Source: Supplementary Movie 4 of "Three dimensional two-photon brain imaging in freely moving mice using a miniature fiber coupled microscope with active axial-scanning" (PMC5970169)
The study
The authors build a small head-mounted two-photon microscope, linked by a bundle of optical fibres to a bench-top laser scanner and focused by an electrically tunable lens, and test it for imaging neurons in the mouse brain.

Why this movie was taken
It is part of the in vivo tests, recorded through a cranial window while the mouse recovered from anaesthesia (mice were briefly given isoflurane to attach the microscope). In these tests, neurons of the motor cortex of C57BL/6 mice carry virally delivered GCaMP6s (calcium sensor, brighter when calcium rises) and tdTomato, both under the synapsin promoter. The movie is a single grey panel, presumably the GCaMP6s channel; the channel and imaging depth are not stated for this movie. Excitation is at 910 nm. In the paper's processing, the fibre pattern is removed by interpolation. The printed clock runs from 0.0 to 99.5 s over 200 frames, about 0.5 s apart; playback is labelled 4x speed. Scale bar 50 µm.

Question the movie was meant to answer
What does the calcium signal in cortical neurons do over time as the mouse recovers from anaesthesia, and where in the field?

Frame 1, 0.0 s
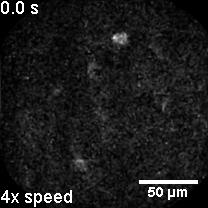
These are motor cortex neurons in a living mouse that is coming out of isoflurane. Their cell bodies sit in a felt of dendrites and axons (neuropil), and virus-infected neurons make GCaMP6s, assuming this panel is the calcium channel. When a neuron fires, voltage-gated channels let calcium into the soma and dendrites, and the sensor brightens. GCaMP6s is slow: in other cortical work it peaks within a few hundred milliseconds of a spike burst and fades over a second or more, so half-second sampling, probably smoothed over about 1 s, should catch bursts but not single spikes. Isoflurane is known to strengthen GABA-A inhibition, open potassium leak channels and reduce glutamate release. Its loss need not appear as a surge: in mouse barrel cortex, high isoflurane makes neurons fire in synchrony, while 0.5% leaves sparse, desynchronised activity much like waking (PMC4830828). The movie therefore asks which cells fire, when, and how much together.

At the start, the population looks mostly quiet. One roughly 13 µm body, the size of a cortical soma, stands out, and a second, far from it, is weaker. A few other patches, probably somata or pieces of dendrite, barely rise above the dim neuropil. The bright neuron may be holding raised calcium after recent firing, or may simply express more sensor or lie better in focus; one frame cannot separate these. Dim areas may likewise hold silent or unlabelled cells.

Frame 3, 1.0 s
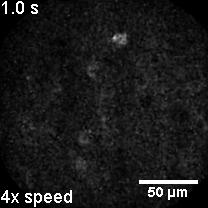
Two neurons are probably clearing calcium from bursts that began before the recording, while a third has just fired. The brightest neuron loses about a quarter of its GCaMP6s signal above the neuropil by 1.0 s, and the weaker starting soma fades by nearly half, as pumps and exchangers would make them do after spiking stops. The neuropil itself falls only about 6%, so overall dimming explains little of this. High sensor expression may still explain why the brightest neuron remains so visible.

A cell body about 20 µm from the weaker starting soma rises out of the neuropil over the same second, slightly at 0.5 s and clearly by 1.0 s. A spike burst opening voltage-gated calcium channels would fill a soma this quickly. The rise runs against the general dimming, so it is local, but it is faint and needs to decay slowly to count as a transient.

One of the starting patches now reads as a soma: its ring with a dark centre matches GCaMP6s in cytoplasm, excluded from the nucleus.

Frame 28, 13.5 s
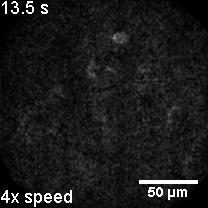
Individual neurons fire in brief, sparse turns, and the brightest neuron settles from an earlier burst. Its GCaMP6s signal decays with a time constant of about 2 s and levels off by 6 to 7 s at roughly half its starting height above the neuropil. That fits calcium clearance down to a steady baseline, which high sensor expression or tonic firing could hold up. Of the two neighbouring somata about 20 µm apart, the first is back near the neuropil level by 2.0 s, and the one that lit at 1.0 s fades over about 3 s, so it was probably a real burst.

Other cells then take turns. At 9.5 s a ring-shaped soma appears about 20 µm from the persistent ring-shaped cell and fades within a second or so. A soma about 50 µm from the persistent cell shows from 10.5 to 11.5 s. The clearest event is a paired arc of signal far across the field, probably the cytoplasm of one soma: it emerges at about 10.0 s, peaks at 12.0 to 12.5 s and is weaker by 13.5 s. These staggered, local changes suggest separate spike bursts, although small focus shifts could contribute to the faint ones. No population-wide change marks waking yet.

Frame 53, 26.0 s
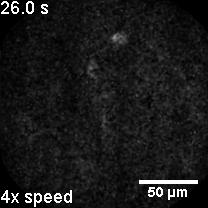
Individual neurons still fire in short, separate bursts, some of them for a second time. The weaker of the two somata that were bright at 0.0 s lights again in the same place, peaking at 16.5 s and fading by 18.5 s. The soma about 50 µm from the persistent ring-shaped cell, last seen near 11 s, returns at 17.0 to 18.0 s. The sharpest case is a soma about 42 µm from the brightest neuron: it rises at 21.5 s, shows a cytoplasmic ring around a dark nucleus at 22.0 s, and has sunk back into the neuropil by 24.0 s. All fit spikes admitting calcium, then pumps and exchangers removing it while GCaMP6s lets go.

Thin elements also light. A short process-like segment beside the persistent soma shows from 13.5 s, strengthens to 15.5 s and is gone by 17.0 s, perhaps dendrite or the edge of a cell body. Near the field edge, fine processes brighten at 20.5 to 21.5 s, just before the ring-shaped cell. The brightest neuron and the persistent soma stay visible and in place throughout, which makes a large focus shift unlikely. Their steadiness suggests high baseline sensor signal, although repeated firing remains possible.

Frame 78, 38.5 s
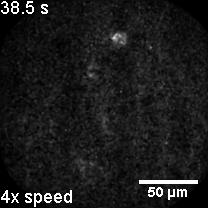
The brightest neuron has probably just taken in more calcium. Its cytoplasm is nearly steady from 26.0 to 38.0 s, apart from a slight rise near 37 s, then brightens around the darker nucleus by 38.5 s. Spikes opening voltage-gated calcium channels on top of an already high sensor baseline could do this, so strong expression alone no longer explains this cell's signal well. The rise rests on one sample and must persist or decay before it counts as a burst.

The persistent ring-shaped soma, about 35 µm away, shows a slightly brighter crescent of cytoplasm around its nucleus from 32.0 to 36.5 s, then slips back by 38.5 s. Most of that slip comes before the brightest neuron rises, and it is small, so it is weak evidence either for independent firing or for one cell opposing the other. A few spikes or a slight focus change could produce it. The surrounding neuropil stays dim, with no sign of many cells firing together.

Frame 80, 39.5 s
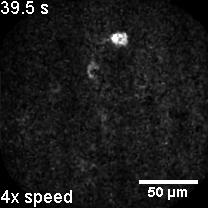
The brightest neuron is now firing strongly, and the persistent ring-shaped soma probably joins it. The brightest neuron's GCaMP6s signal climbs at each half-second step from 38.5 to 39.5 s, which confirms the rise that earlier rested on one sample. A climb this large, to roughly four times its resting height above the neuropil, suggests repeated spikes bringing in calcium faster than pumps and exchangers remove it, although smoothing over about 1 s blurs the onset. The cytoplasm now nearly hides the nucleus. A faint strand beside the soma appears at 39.0 s and strengthens at 39.5 s, probably a proximal dendrite sharing the calcium rise.

The ring-shaped soma's cytoplasmic crescent brightens by about half between 38.5 and 39.5 s, to its highest level so far, while its nucleus stays dark. Stray light from the bright cell is an unlikely cause, because neuropil at a similar distance rises much less. Shared input could recruit both cells, though a small focus shift could also sharpen the crescent. Two other faint arcs, possibly somata, appear only at 39.5 s; one lies where a ring-shaped cell lit at 22.0 s. The neuropil stays dim, so activation remains confined to a few cells.

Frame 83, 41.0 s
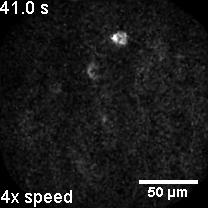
The brightest neuron has passed its calcium peak and is recovering: its GCaMP6s signal dips at 40.0 s, then falls steadily through 41.0 s, and the dim nucleus shows again within the cytoplasm. Firing has probably slowed or stopped, so pumps and exchangers now remove calcium faster than it enters. A decline over seconds suits this slow sensor and completes the rise and fall expected of a burst train. The cell remains bright, with most signal at the pole facing the strand, perhaps where cytoplasm is thickest. The strand fades from 40.0 s and is lost by 41.0 s, well before the soma. A thin dendrite, with more membrane per volume, would clear calcium sooner, although its weak signal would also reach the noise first.

The persistent ring-shaped soma peaks at 40.0 s, about half a second after the brightest neuron, and has lost about half its rise by 41.0 s. A matching rise and fall favours a small burst in this cell too, probably from shared input, although a brief focus change remains possible. Of the two faint arcs, one lasts only to 40.0 s. Still no population-wide rise appears.

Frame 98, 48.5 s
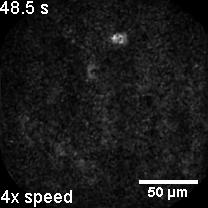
The brightest neuron fires a second burst while another neuron takes a brief turn. Its GCaMP6s signal falls to a low at 44.5 s, climbs again through 45.5 to 46.0 s by about half the size of the first rise, then declines through 48.5 s. The strand beside it lights again at 45.5 to 46.0 s and fades with it, which strengthens the reading of a proximal dendrite filled by the same spikes.

A soma about 41 µm from the brightest neuron emerges faintly at 44.5 s, shows a cytoplasmic ring at 46.0 to 46.5 s, is fading at 47.0 s and is almost lost by 48.5 s. A rise and fall over about four seconds fits a spike burst followed by calcium clearance and slow GCaMP6s release. It lies on the other side of the brightest neuron from the cell that lit at 22.0 s, about 74 µm from that cell, so it is a different neuron.

Its timing matches the brightest neuron's second burst, so shared input is possible, though one coincidence is weak evidence. The persistent ring-shaped soma fades gradually and does not join them, which argues against a field-wide brightness change. Recruitment still looks sparse, without a population-wide rise.

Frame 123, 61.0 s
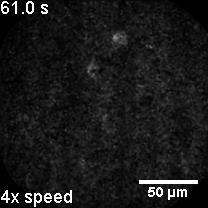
The brightest neuron has returned to its resting calcium level after its bursts. Its GCaMP6s signal falls from 48.5 to about 54 s, then stays nearly flat to 61.0 s, with the nucleus less distinct from the dimmer cytoplasm. A drop that stops at the same level as before 38 s fits pumps and exchangers finishing their work, and shows that bleaching has cost little. What remains probably reflects strong sensor expression, possibly with low tonic firing.

The persistent ring-shaped soma now takes its own turn: its cytoplasmic crescent is dim until 55.5 s, brightest at 56.5 to 57.0 s, and back near its starting level by 59.5 s, around a nucleus that stays dark. A thin proximal process shows at one end at the peak. Because the brightest neuron does not rise with it, the two cells can clearly fire apart, although a local focus change could contribute. A patch about 35 µm from this soma, perhaps another cell, stands out at 56.5 to 57.5 s, so shared activation remains a guess. The population as a whole stays quiet.

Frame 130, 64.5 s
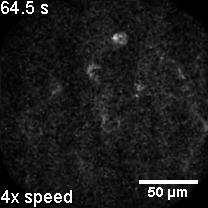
Several neurons now brighten almost together, the clearest hint so far of shared recruitment. First, at 62.0 to 62.5 s, the soma that fired at 1.0 s lights again and fades by 63.5 s, and elongated segments near the field edge, perhaps dendrites, begin to show. The brightest neuron then leaves its plateau at 64.0 s and climbs to 64.5 s, most strongly at one pole. A small patch about 45 µm away, probably a soma, emerges at 64.0 s and strengthens at 64.5 s. By then the persistent soma's crescent is brighter, a cup-shaped outline like cytoplasm around a nucleus shows about 48 µm from it, roughly where a soma lit near 11 and 17.5 s, and another patch appears 34 µm away on its other side.

Shared excitatory input could bring these cells to fire within the same second. That need not mean waking: in barrel cortex, synchrony belongs to deeper isoflurane, and light isoflurane gives sparse, desynchronised firing (PMC4830828). Also, the brightest neuron's nucleus looks sharper, so a small focus shift, perhaps from the mouse moving, could reveal several structures at once. Slow decay over the next seconds would favour calcium. The neuropil between them stays dim.

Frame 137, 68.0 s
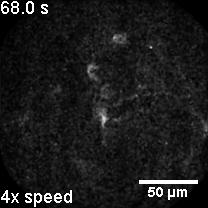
Activity now reaches into dendrites. Beside the cup-shaped outline seen at 64.5 s, a compact bright spot forms by 65.0 s and strengthens through 67.0 to 68.0 s, while fine processes emerge from it in at least three directions. This looks like a dendritic branch point or small cell body filling with calcium, probably as spikes spread back into its dendrites or synaptic input opens channels there. The cup itself fades as the spot grows. It lies about 10 µm away, where a soma lit near 11 and 17.5 s, so it is probably a separate neuron. One process reaches about 34 µm to a bright spot beside the patch I called a probable soma, so part of that patch may be dendrite.

Other elements are out of step. A thin process at the field edge lights along more than 50 µm from 65.0 to 66.0 s and mostly fades by 67.0 s, and the patch 34 µm from the persistent soma peaks at 65.0 s with a faint process of its own. The brightest neuron peaks at 65.0 s and declines gradually, which favours calcium clearance, while the persistent soma brightens again at 68.0 s. Staggered firing fits, but movement through depth could also swap which dendrites are in focus.

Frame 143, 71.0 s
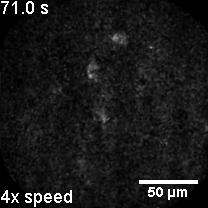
Calcium is probably leaving the active dendrites, with their thinnest parts going quiet first. The long process leading toward the probable soma is still traceable at 68.5 s but largely lost by 69.0 s. The short side branch follows by 69.5 s, while the compact body or branch point fades more gradually through 71.0 s. Thin dendrites have more pump-bearing membrane per volume, though their weak signal also reaches the noise sooner.

Nearby cells keep their own timing. A rounded soma about 21 µm from the persistent soma is clearest at 68.0 to 68.5 s and nearly gone by 71.0 s, perhaps the cell seen at 9.5 s. The patch 34 µm from the persistent soma strengthens at 69.0 to 69.5 s, then fades. The brightest neuron stays nearly steady.

Focus may also have moved slightly: the persistent soma dips at 69.0 s and recovers, and a tiny bright spot vanishes around 69.5 s and returns by 71.0 s. So the abrupt dendritic loss may not be all clearance.

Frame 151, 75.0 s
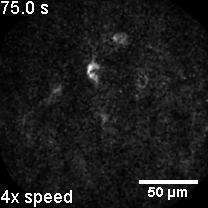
The persistent ring-shaped soma is now firing its strongest burst so far. Its GCaMP6s signal dips at 72.0 to 72.5 s, makes a small rise at 73.0 s and then climbs steeply from 74.5 to 75.0 s, while short processes, probably proximal dendrites, brighten at both ends. Spikes spreading from soma into dendrites would open voltage-gated calcium channels in both.

Two other cells join it. The patch 34 µm away strengthens from 73.5 s, and by 75.0 s a faint process runs from it for nearly 40 µm away from the active soma, so it is probably a soma or thick dendrite filling with calcium. A ring-shaped soma about 41 µm from the brightest neuron appears by 74.5 s, within about 2 µm of where a ring lit at 22.0 s, so it is probably the same cell firing again.

This overlap supports shared input to a subset, because the brightest neuron stays nearly level and the compact body or branch point fades until 74.5 s. A small focus shift could help reveal the faint ring, but would less easily explain the large somatic rise.

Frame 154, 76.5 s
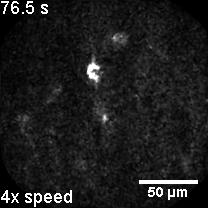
The persistent ring-shaped soma is still loading calcium, making this the strongest burst in the movie and clearly outshining the formerly brightest neuron, which stays nearly level. Its GCaMP6s signal rises at each sample to 76.5 s, so spikes are probably arriving in a sustained train that outpaces calcium clearance. The nucleus stays darker, and the proximal process at one end grows more distinct. The cytoplasm is near display saturation, so its true peak may be hidden.

The compact body or branch point, about 41 µm away, stops fading and brightens from 75.5 s into a sharp spot by 76.5 s. The soma's opposite process points roughly toward it, so it could be that cell's dendrite, but shared input to separate cells fits equally well.

Their partners drop out: the faint ring is nearly lost by 76.0 s, and the patch 34 µm away dims as its process disappears. A fuzzy patch emerges near that process's far end. Recruitment remains selective, although slight focus drift could explain the faint exchanges.

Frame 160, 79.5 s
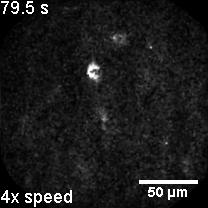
The persistent ring-shaped soma is coming off its large burst, with calcium clearance now probably outpacing entry. Its cytoplasm stays near display saturation from 76.5 to about 78.5 s, then dims and narrows through 79.5 s, so the signal held high for at least two seconds before visibly falling. That suggests a prolonged spike train, although saturation hides the peak and slow GCaMP6s release stretches the decline. The proximal processes at both ends peak at 77.0 s and weaken from about 77.5 s, before the soma visibly does; faster clearance in thin dendrites would fit, but the saturated soma may already have been falling.

The compact body or branch point holds to 78.0 s and then loses about half its rise by 79.5 s, in step with the soma's decline. This keeps both a shared dendrite and shared input possible. The patch 34 µm away and the fuzzy patch beyond it had already sunk toward the neuropil by about 78.0 s. The formerly brightest neuron remains nearly steady, so the fading is not field-wide, and no population-wide rise follows.

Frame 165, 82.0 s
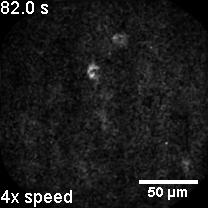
The persistent ring-shaped soma keeps clearing calcium from its large burst. Its GCaMP6s signal falls fairly steadily from 79.5 to 82.0 s, leaving a thinner, uneven cytoplasmic crescent around the dark nucleus and only a trace of its proximal processes. The cytoplasm is now mostly below display saturation, so the decline is easier to follow. Several seconds of fading after a long spike train fits pumps and exchangers working while GCaMP6s slowly releases calcium, and nothing suggests a second burst.

The compact body or branch point also sinks, to a faint smear by 81.5 s. A tiny spot beyond it sharpens at 80.5 s, then is lost. Two distant puncta also brighten around 80.0 to 80.5 s and later dim, so a small focus shift is likelier than synaptic activity. The formerly brightest neuron changes little, so the soma's larger, steady loss is probably real clearance. A patch near the field edge, more than 100 µm from this soma, is modestly brighter at 81.5 to 82.0 s, perhaps another cell; otherwise the population remains quiet.

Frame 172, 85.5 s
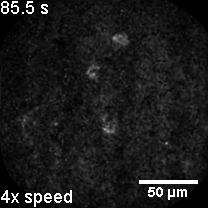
A neuron has probably begun filling with calcium just as the persistent ring-shaped soma finishes clearing its burst. About 50 µm from that soma, a cup of signal some 12 µm across is hinted at by 83.5 to 84.0 s, faint at 85.0 s and distinct at 85.5 s, around a darker centre. It lies where a soma lit near 11 and 17.5 s, and roughly where the 64.5 s outline showed, so the same cell is probably active again. The compact body at its edge may be a proximal dendrite or a neighbouring process.

Thin processes near the field edge also light at 84.5 to 85.0 s and are fading by 85.5 s. They lie beyond the patch 34 µm from the persistent soma, where signal rose near 21 and 76.5 s, and not on the opposite edge, where the long process lit at 65 s; that one stays dark. Repeated shared input could recruit the same elements, but so could a return to the same depth: two distant puncta dim between 84.5 and 85.0 s, just as the cup emerges. The formerly brightest neuron hardly changes, so activation still looks sparse.

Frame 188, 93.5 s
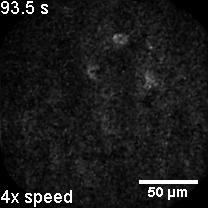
The cup-shaped soma has completed a burst. Its GCaMP6s signal strengthens through 87.0 to 88.0 s, heaviest in the cytoplasm at one pole, peaks at 88.5 to 89.0 s and is more compact by 89.5 s. It falls sharply by 90.0 to 91.0 s and is nearly lost in the neuropil by 93.5 s. Several seconds of raised calcium suggest repeated spikes, with pumps and exchangers then winning. Because the signal filled in and outlasted the first outline, a passing focus shift alone now explains it less well.

After it goes quiet, another neuron lights. About 44 µm from the formerly brightest neuron, a patch the size of a soma, with irregular edges, emerges at 93.0 s and is clear at 93.5 s, but is absent at 92.5 s. It lies on the opposite side of that neuron from the cell that fired near 46 s, so it is not that cell. It overlaps the place where a ring-shaped soma lit at 22.0 and 74.5 s, offset by about 6 µm, so it may be that cell or a close neighbour.

The formerly brightest neuron changes little, and the persistent soma only dims modestly, keeping its dark nucleus. Activity still passes between individual cells, without a population-wide rise.

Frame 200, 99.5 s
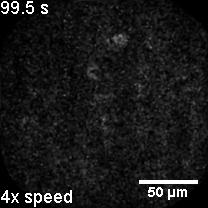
Two neurons take turns as the recording ends. The soma-sized patch 44 µm from the formerly brightest neuron stays high from 94.0 to 95.0 s, weakens at 95.5 s and is nearly lost by 97.0 s, so it now counts as a brief burst followed by calcium clearance. As it fades, a soma about 21 µm from the persistent ring-shaped cell emerges faintly at 95.5 s. At 96.0 to 96.5 s it shows bright cytoplasm around a dimmer centre, and it sinks back through 97.5 to 98.5 s. It lies within about 3 µm of the cell seen near 9.5 and 68 s, so the same neuron has probably fired again.

The persistent soma narrows at 96.5 to 97.5 s and a faint process shows beside it at 96.5 s, so a small focus shift may have sharpened its neighbour. The formerly brightest neuron stays nearly steady.

By 99.5 s the population is quiet again. Across the movie, calcium rose in scattered, partly overlapping bursts, with the strongest after about 38 s and no population-wide surge. Sparse, desynchronised firing of this kind is what light isoflurane or waking gives in barrel cortex (PMC4830828), so it does not argue against recovery; one short recording cannot show which state this is.

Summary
Motor cortex neurons probably report firing here through GCaMP6s: spikes open voltage-gated calcium channels and the sensor brightens, then pumps and exchangers clear calcium and it dims. At the start, one bright soma is still decaying from an earlier burst and reaches a steady level by about 7 s. Before 38 s, other cells rise only briefly (1.0, 9.5, 12.5, 16.5, 17.5, 22.0 s). The bright soma climbs from 38.5 to 39.5 s, probably in a spike train, fires a second, smaller burst at 46 s, and returns to its resting level by about 54 s. The ring-shaped soma 35 µm away joins the first burst weakly. Several cells brighten near 64.5 s, and fine processes light from 65 to 68 s. The ring-shaped soma fires most strongly, rising from about 74.5 s, staying near display saturation until about 78.5 s, then clearing over several seconds while the bright soma hardly changes. A cup-shaped soma follows (85.5 to 90 s), then two other cells (93 to 98 s). The field is quiet by 99.5 s.

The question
Partly. Calcium rises in scattered, partly overlapping events lasting one to several seconds, mainly in two somata 35 µm apart and in fainter cells and processes around them. The frames at 39.5 and 76.5 s show this best: a different soma dominates each, and the neuropil stays dim. The frame at 64.5 s offers the best hint of shared recruitment, though a focus shift could contribute. The strongest events come after 38 s, but the field at 99.5 s is quieter than at 0.0 s, so I see no steady rise or population-wide surge. A surge is not required: in mouse barrel cortex, high isoflurane synchronises neurons, while light isoflurane leaves sparse, desynchronised firing much like waking (PMC4830828). The pattern is therefore compatible with light anaesthesia or waking. Without a deep-anaesthesia or awake baseline, behaviour or repeats, the movie cannot say which.

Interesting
First, the two dominant neurons have their largest bursts about 38 s apart, yet are not wholly independent. The ring-shaped soma rises half a second after the bright soma at 39.5 s, and both rise near 65 s, but the bright soma barely responds to the ring's large burst. Partly shared input could do this. I am fairly sure of the timing, but unsure of the cause; longer recordings with correlation analysis, then stimulation of one cell, would test it.

Second, the same cells return. A ring-shaped soma 41 µm from the bright one lights at 22.0 and 74.5 s, each time within about two seconds of processes near one field edge; those processes light again near 85 s without it. The cup-shaped soma probably lights near 11, 17.5, 64.5 and 88 s. A loosely recurring ensemble could do this, but so could returns to the same depth. In the authors' depth series, cell bodies stay visible over roughly 10 to 15 µm, so tiny shifts should not hide a whole soma, though they could hide thin processes. Confidence is low; simultaneous tdTomato imaging would track depth.

Third, the compact body about 40 µm from the ring-shaped soma brightens and fades with that soma's burst. It could be its dendrite, carrying back-propagating spikes, or a separate cell with shared input; it also lit alone, more strongly than the soma did, near 68 s. Confidence is low to moderate; a tdTomato depth stack could trace the connection, and faster imaging could time the two signals.

